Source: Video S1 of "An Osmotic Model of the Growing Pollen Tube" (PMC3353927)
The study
The authors build a quantitative model of pollen tube growth (water uptake, turgor pressure, wall deposition) and compare it with experiments on Lilium longiflorum pollen tubes grown in culture medium.

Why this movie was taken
It is one of the dye experiments on the permeability of the tube surface. Living tubes are exposed to Calcein AM (2 µM in the methods), a lipid-permeable compound that fluoresces only after it is cut to calcein in the cytoplasm; the authors take the signal as a measure of calcein concentration. Single view from a confocal microscope: the grey transmitted-light image with calcein fluorescence overlaid in false colour, red (low) to blue (high). The caption refers to four tubes; the other dark objects in the field are not identified. No genetic modification or inhibitor is mentioned. Playback is accelerated 20 times; the frame interval is not stated and no clock is printed (the label "z=0.000 m" is not a time). No scale bar; the paper gives a tube radius of about 8 µm.

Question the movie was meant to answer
Where and when does calcein fluorescence appear in the tubes, and how does its distribution change over time?

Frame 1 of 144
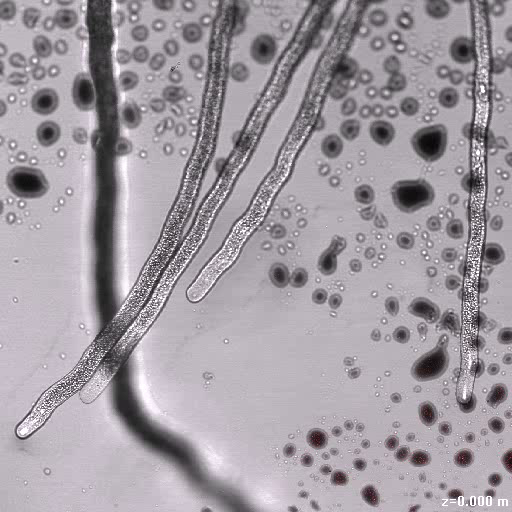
Four lily pollen tubes lie in focus, each the elongated tip of a single vegetative cell that in nature carries sperm toward the ovule. In growing lily tubes, turgor fed by water uptake stretches the soft apical wall while vesicles deliver pectin and membrane there; behind the tip, the wall is stiffer and expands little. That polarity shows here: organelle-packed, granular cytoplasm fills the shanks, and several domes look smoother and clearer, consistent with the vesicle-rich apical zone that excludes larger organelles. The smooth, unbroken outlines suggest intact, turgid cells, though one frame cannot show whether they are growing or streaming.

The experiment asks where dye can enter. Calcein AM crosses membranes by dissolving in lipid, and cytoplasmic esterases then cut it to charged, fluorescent calcein, which is largely trapped. Signal therefore reports entry plus cleavage, then spread by diffusion and streaming, rather than entry alone.

For now the tubes show no detectable calcein, so they give an unlabelled baseline. Only some dark, rounded bodies near the right-hand tube's tip carry faint, low-level signal. These are unidentified; if they are lipid-rich droplets, they might be autofluorescent or gathering dye. The thick, dark, defocused strand may be another tube at a different depth.

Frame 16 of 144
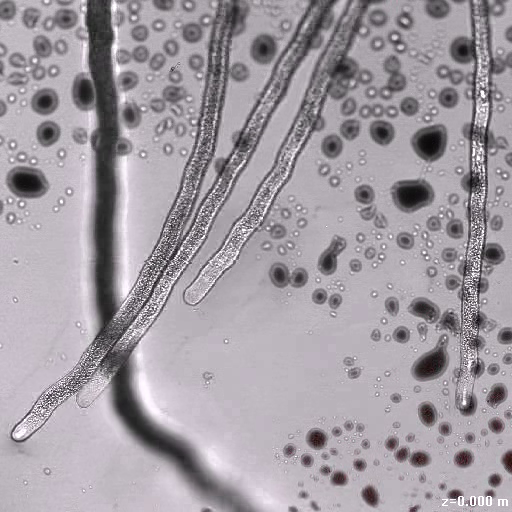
All four tubes are growing. Each dome has advanced by roughly a quarter to a third of a tube width past neighbouring objects that stayed put, while the bends in the shanks kept their shape and position. New surface is therefore being added at the tips. The process underneath is probably the usual one in lily: turgor stretches the soft apical wall, secretory vesicles supply fresh pectin and membrane, and water enters to fill the added volume. The granular texture in the shanks is rearranged between frames, consistent with organelles carried by actin-myosin streaming, though single organelles cannot be followed at this spacing. The domes remain smoother than the shanks, so polarity is maintained.

The tubes still show no detectable calcein, even though they are alive and growing. Dye may not yet have reached them in quantity, or entry and esterase cleavage may still be below the display threshold. Faint signal persists only in the unidentified bodies near the right-hand tip.

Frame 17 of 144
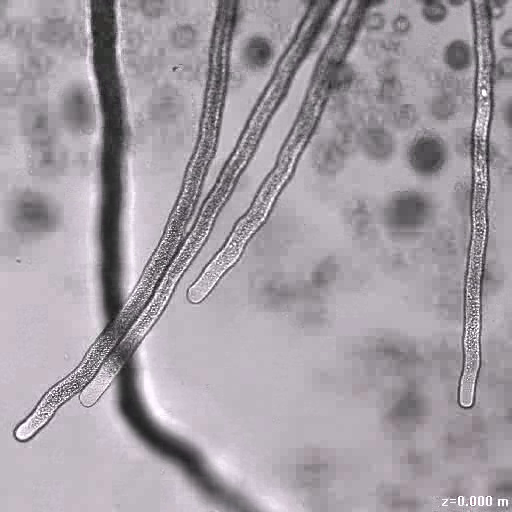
The tubes come through a sudden disturbance with their form and internal polarity intact. All four domes shift together by a small fraction of a tube width, as do the shank bends, so this is displacement rather than growth or retraction. The thick, defocused strand is deflected farther, by about half a tube width, so the view alone did not move; something also pushed on the objects, as a current in the medium would. No outline collapses or bulges, as severe turgor loss or bursting would probably cause, and the domes stay smoother than the granular shanks. Any growth within this single interval is hidden by the shift.

The rounded bodies blur or disappear while the tubes remain sharp, so most lie in a separate layer, outside the tubes. Fluid addition, perhaps of dye, could explain this, but so could refocusing. Their faint signal is weaker, probably because they defocused or were moved rather than because they lost dye.

The tubes still show no detectable calcein.

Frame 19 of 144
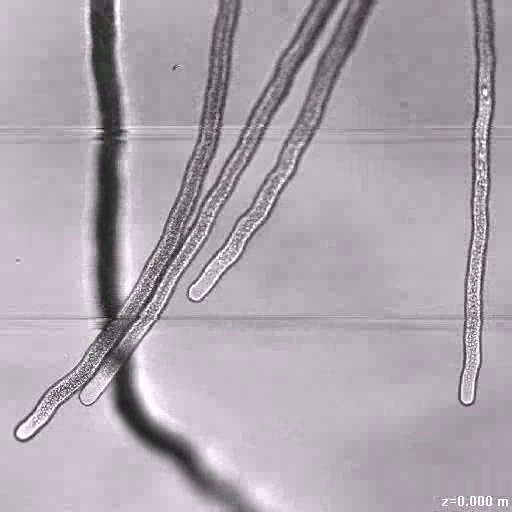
The tubes stay intact while the fluid around them is probably being disturbed. The rounded bodies vanish from view, leaving at most vague shadows, while tube walls and granules stay sharp and the defocused strand keeps a similar blur. This weakens frame 17's refocusing alternative, which should have blurred the tubes too; the bodies were more likely lifted or washed away. Brief jolts within single scans also fit liquid being added, perhaps with the dye, although no addition is directly visible.

The strand swings back by about half a tube width to near its original place. The right-hand tube slips back along its own length, bend and dome together, by about a fifth to a third of a tube width, while the two left-hand domes stay in place. Because bend and dome move together, passive flexing or sliding explains this better than shrinkage of the tip. The domes keep their rounded outline and smoother contents, so there is no sign of bursting or gross turgor loss.

The tubes show no detectable calcein. If dye has just arrived, this is expected: it must still cross the wall and membrane and be cleaved by esterases before any signal builds up.

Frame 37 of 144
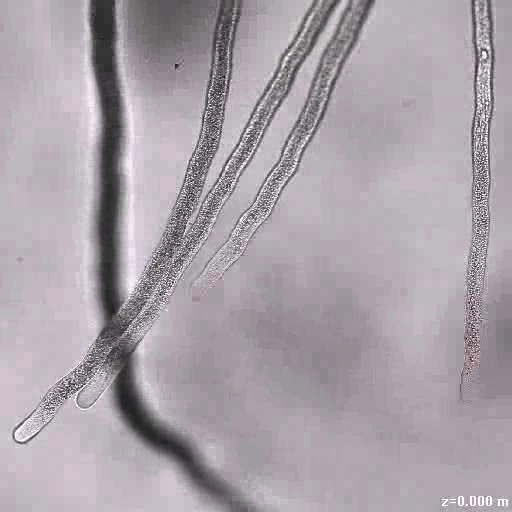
The right-hand tube makes the first detectable calcein, so some calcein AM has entered and met active esterases. A trace appears near the tip by about frames 27–28; by now weak, speckled signal covers roughly six tube widths, strongest a few widths behind the tip and faint at the extreme apex. Faster entry near the tip could explain this, but so could local esterase activity. Changing focus limits this reading, because this tube's and the third tube's domes fade to thin outlines while shank granules sharpen. The third tube has at most a trace; the two left-hand tubes remain unlabelled.

In the right-hand tube, shank contents are carried away from the tip as a block. Bright inclusions spread over about eight tube widths move back together by roughly two and a half widths, then stop. Inclusions near the walls move the same way as central ones, unlike reverse-fountain streaming, in which organelles run tipward along cortical actin and return along inner bundles (PMC7744591). A pressure-driven flow after the disturbance is a possible cause, but a guess; the dome also drew back by about a fifth of a width before it defocused. The second tube's dome barely advances, so its growth probably slowed.

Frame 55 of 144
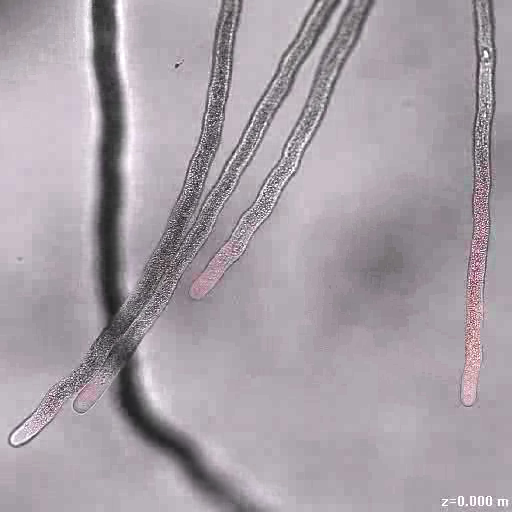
All four tubes now make calcein, and in each it appears toward the tip while older shank stays unlabelled, although that shank is in focus. This repeated pattern strengthens the case that the tip region takes up or cleaves the dye faster. In many species, including lily, the inner wall layer is generally lacking at the tip (PMC4844286), so the thicker wall may slow entry farther back, but local esterase activity or cytoplasm content could also matter.

In the right-hand tube, calcein rises most near the tip, and its rear edge moves back about seven to eight tube widths. Streaming and diffusion probably carry trapped calcein rearward, though slower local production crossing the display threshold would look similar. The inclusions just ahead of this edge have come to rest, so a continuing block flow of the shank does not explain the spread.

With its dome refocused, this tube's apex is labelled, so frame 37's missing apical signal was at least partly a focus effect. The two left-hand tubes still label weakly and patchily, mainly just behind the apex. Both of their domes advance by about a quarter to a third of a tube width, so growth continues during loading. The right-hand dome regains about a quarter width, though its changing focus makes this less certain.

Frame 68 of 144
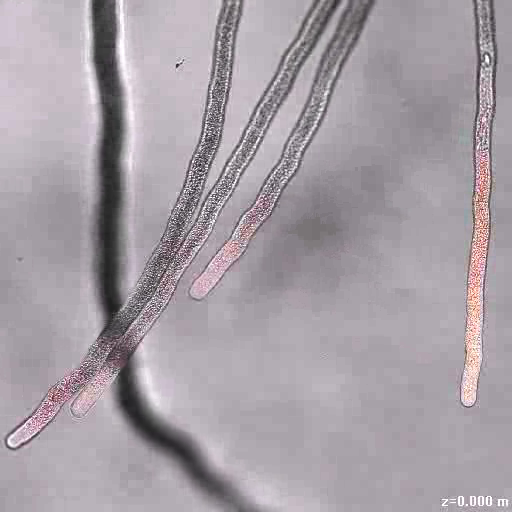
The tubes keep producing and trapping calcein, and the labelled cytoplasm now reaches farther into the older shanks. In the right-hand tube, signal rises along the whole labelled stretch and stays highest toward the tip. Faint speckle appears about four to five tube widths beyond the former rear edge, while the strong signal soon stops extending and instead intensifies up to an abrupt step. The step lies near where finely granular cytoplasm gives way to coarser inclusions, so less accessible cytoplasm there could explain it, as could the tube leaving the optical section.

The inclusions beyond the step have begun to creep tipward together, by about a third of a tube width. Label therefore spreads rearward against the only bulk movement visible in that shank, which favours diffusion, unresolved finer streaming or slow local production.

The third tube's label extends about three tube widths back. It and the leftmost tube are strongest a little behind the dome, so the peak need not mark the entry site: the vesicle-crowded apex may hold less free cytosol, or dye may be carried back.

The leftmost dome advances about a fifth of a tube width and the second about a third; the other two show no clear advance, so rearward spread continues even where growth is undetectable.

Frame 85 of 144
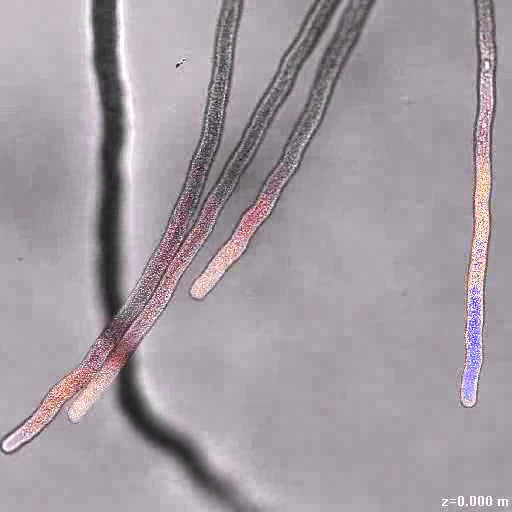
The tubes continue to accumulate calcein faster than they lose it, most strongly toward the tip. The right-hand tube reaches the top of the display range near its apex first, and this zone then extends about seven tube widths rearward. Lower levels lie farther back, as expected if a tip-biased source feeds diffusion and finer streaming, although local production that slows with distance could give the same sequence. Faint label now passes the inclusion, which creeps tipward by about a quarter of a tube width with its neighbours, so label and visible contents still move in opposite directions. Signal beyond the earlier step has strengthened, so there is no complete barrier there, but the level still drops where fine granules give way to coarser contents; a difference in accessible cytoplasm or depth remains possible.

In the other three tubes, the label's rear edge moves back roughly two to four tube widths. The third tube's signal is now high right into its dome, weakening frame 68's suggestion that the apex contains too little free cytosol to label strongly.

The two left-hand domes advance about a third of a tube width. The third and right-hand tubes show no clear advance, yet load strongly, so tip-biased loading does not require detectable elongation.

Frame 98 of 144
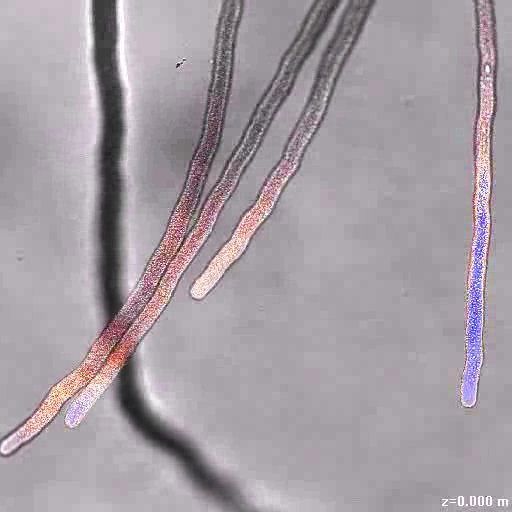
Production and rearward spread of calcein continue in all four tubes. In the right-hand tube, the zone at the top of the display range lengthens rearward by about another seven tube widths; within it, any further rise or tip-to-shank gradient is hidden. The inclusion far up this shank drifts about a third of a tube width the other way, toward the tip, so this advance is not carried by the bulk movement visible there. Diffusion, small-scale streaming or continued local cleavage could each bring successive stretches of cytoplasm to that level.

The second tube now reaches the top level too, first within about two tube widths of its apex, repeating the right-hand tube's sequence. Its dome advances about a third of a tube width and the leftmost dome, now at the edge of view, slightly less, so dye loading has not stopped growth. The third tube shows no clear advance, although its label moves back about three tube widths.

The leftmost tube's label spreads rearward unevenly: a shank patch strengthens behind a weaker stretch. A tip source alone would not predict this; local production is possible, but so is uneven depth in the optical section.

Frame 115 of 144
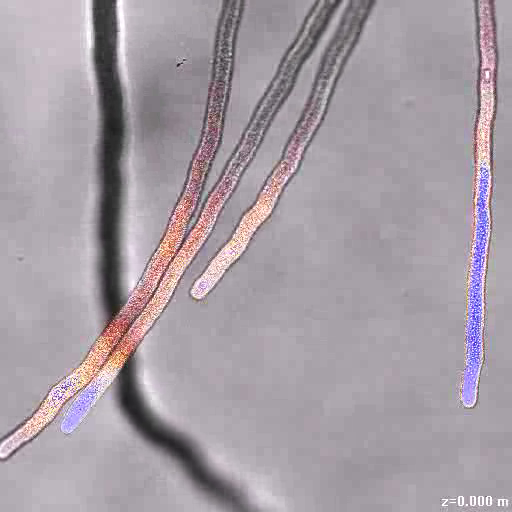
The tubes still make and trap calcein, but the right-hand tube's front of top-level signal has slowed sharply: it fills in its speckled rear margin and moves back only about one tube width. It has come to lie close to where label stepped down earlier, near the change from finely granular to smoother shank, so a local difference in accessible cytoplasm or depth may hold it there; a plateau in the source or longer paths for diffusion could add to this. Lower-level signal beyond the front keeps rising. The inclusion there continues tipward by about a third of a tube width, so net rearward flow is not evident.

The second tube's top-level zone roughly doubles, reaching about four tube widths from its apex, while its dome advances nearly half a tube width. The third tube shows no clear elongation, yet reaches top level in speckles at its apex and in a patch behind it.

The leftmost tube first reaches top level in a wider segment about five tube widths behind its tip. More cytoplasm in the optical section may explain this, so it need not mark faster entry. Its shank patch also strengthens and extends rearward, keeping local production possible. The dark band where both left-hand tubes cross the defocused strand comes from the transmitted-light background, not necessarily from calcein.

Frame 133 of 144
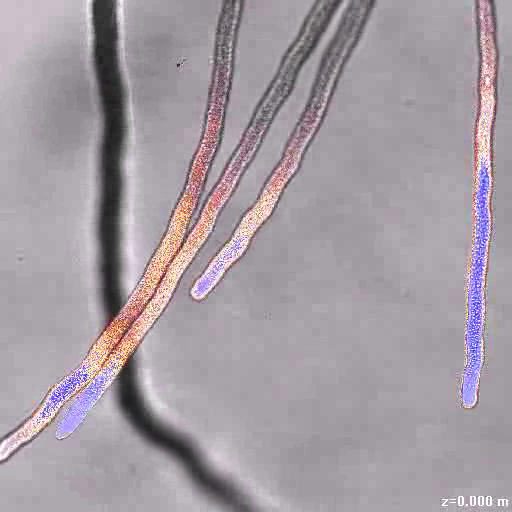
All four tubes keep gaining calcein. In the right-hand tube the front of top-level signal moves back by less than one tube width, but the shank behind it keeps rising, including around the inclusion many widths farther back. The tube is therefore still loading or redistributing calcein, and its halted front is no evidence that dye has run out. A local change in cytoplasm or depth near the front fits this, as does a balance of entry, cleavage and spread; display saturation hides any further rise near the tip. The inclusion loses contrast but stays visible, and drifts another third of a tube width tipward, against the label's spread.

The third tube now has a speckled top-level zone nearly four tube widths long, densest near its apex, repeating the tip-first sequence without clear elongation. The second tube's zone reaches about five tube widths, as its dome advances nearly half a width.

In the leftmost tube, the top-level patch grows both tipward and rearward. Local accumulation spreading both ways could explain this, as could its wider segment placing more cytoplasm in the section. Signal in its older shank also strengthens, so production there remains possible alongside transport from the tip.

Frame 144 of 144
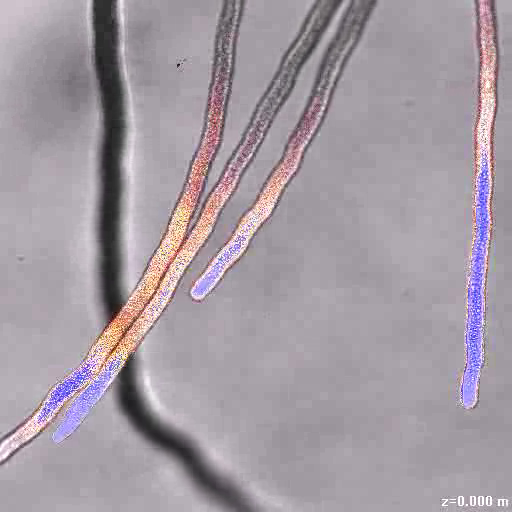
The tubes are still accumulating calcein when the movie ends, so they have not reached a common steady state. The third tube's top-level zone fills in more than it lengthens, still without clear elongation, and its faint rear edge does not clearly move. The right-hand tube's front barely moves, while the shank beyond it still gains signal and its inclusion drifts a further third of a tube width tipward. The second tube's dome advances about a third of a tube width, so it is still growing and polarized after loading, and its top-level zone extends rearward by about one width.

The second tube also gains top-level speckle in its shank, roughly ten tube widths behind the apex and beyond a weaker stretch near the defocused strand. The leftmost tube strengthens around its patch and farther back; its apex lies out of view. Local production could contribute, but the strand may reduce signal where it crosses, or the tubes may change depth there.

Overall, signal starts toward the tip and spreads back, supporting tip-biased loading, but calcein alone cannot separate faster entry from faster cleavage. In the right-hand tube this spread runs opposite to the visible drift of shank contents, so it is not simple carriage by that drift.

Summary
Lily pollen tubes grow at the tip: turgor stretches the soft apical wall, vesicles add wall and membrane, and streaming moves the cytoplasm behind (known from other work). The times below are frame numbers, since the frame interval is unknown. All four tubes advanced between frames 1 and 16, unlabelled. Around frames 17–19 the medium was probably disturbed, perhaps by dye addition; the tubes kept their form, but the right-hand tube's shank contents then moved about two and a half tube widths away from the tip as a block, stopped by about frame 37, and crept back tipward from about frame 55 to the end. Calcein reported dye entry plus esterase cleavage: a trace in the right-hand tube by frames 27–28, clear by 37, and in all four tubes by 55, always toward the tip. Label spread into older shanks, and top display level was reached by the right-hand tube by frame 85, the second by 98, and the leftmost and third by 115. From frame 98 the right-hand tube's top-level front slowed sharply, although signal beyond it kept rising, as in the other tubes. The two left-hand tubes grew while loading; the other two showed little or no later advance.

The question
The movie answers this partly. Where and when are clear: no calcein is detectable through frame 19, it appears in the tip region by frames 27–55, then intensifies and extends rearward (frames 68, 98, 144), leaving the oldest visible shank weak or unlabelled in three tubes. The peak is not always at the extreme apex; the leftmost tube is strongest several widths behind it. Why is not settled: tip-biased signal could come from faster entry, faster cleavage or differences in accessible cytoplasm. Rearward advance could be diffusion, fine streaming or slower local production; in the right-hand tube it ran against the visible tipward drift of shank inclusions after frame 55, so that drift did not carry it. Focus changes, display saturation and the unknown frame interval and dye arrival time prevent rates being read.

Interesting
1. The third and right-hand tubes advanced before the disturbance. Afterwards the third did not advance, and the right-hand dome drew back, regained about a quarter of a tube width by frame 55–60, then hardly moved; the second tube grew nearly three widths by frame 144. Both slowed tubes still loaded strongly from the tip. Handling, solvent or an osmotic step may have arrested growth without abolishing tip-biased loading, and a pressure change might also explain the block movement of shank contents. The arrest is fairly likely; its cause is a guess. Test: solvent-only and medium-only additions with tip and inclusion tracking, then loading of deliberately arrested tubes.

2. The leftmost tube's apex stays weaker than the segment behind it while it is in view (frames 68, 85, 98), unlike the other tubes late on. Vesicle crowding may reduce free cytosol, or the tip may leave the focal plane. Confidence is low. Test: z-stacks, with a preloaded inert cytosolic dye as a volume reference.

3. The right-hand tube's top-level front moves about seven tube widths between frames 85 and 98, then only about one and a half by frame 144, stalling near where label stepped down at frame 68 and fine granules give way to smoother shank. Less accessible cytoplasm or a change of depth there is the likeliest reason; a balance of entry, cleavage and spread is another. The slowing is clear; the mechanism is not. Test: unsaturated z-stacks with a cytosolic volume reference, calcein photobleaching on both sides of the boundary, and dye washout with and without actin inhibition.

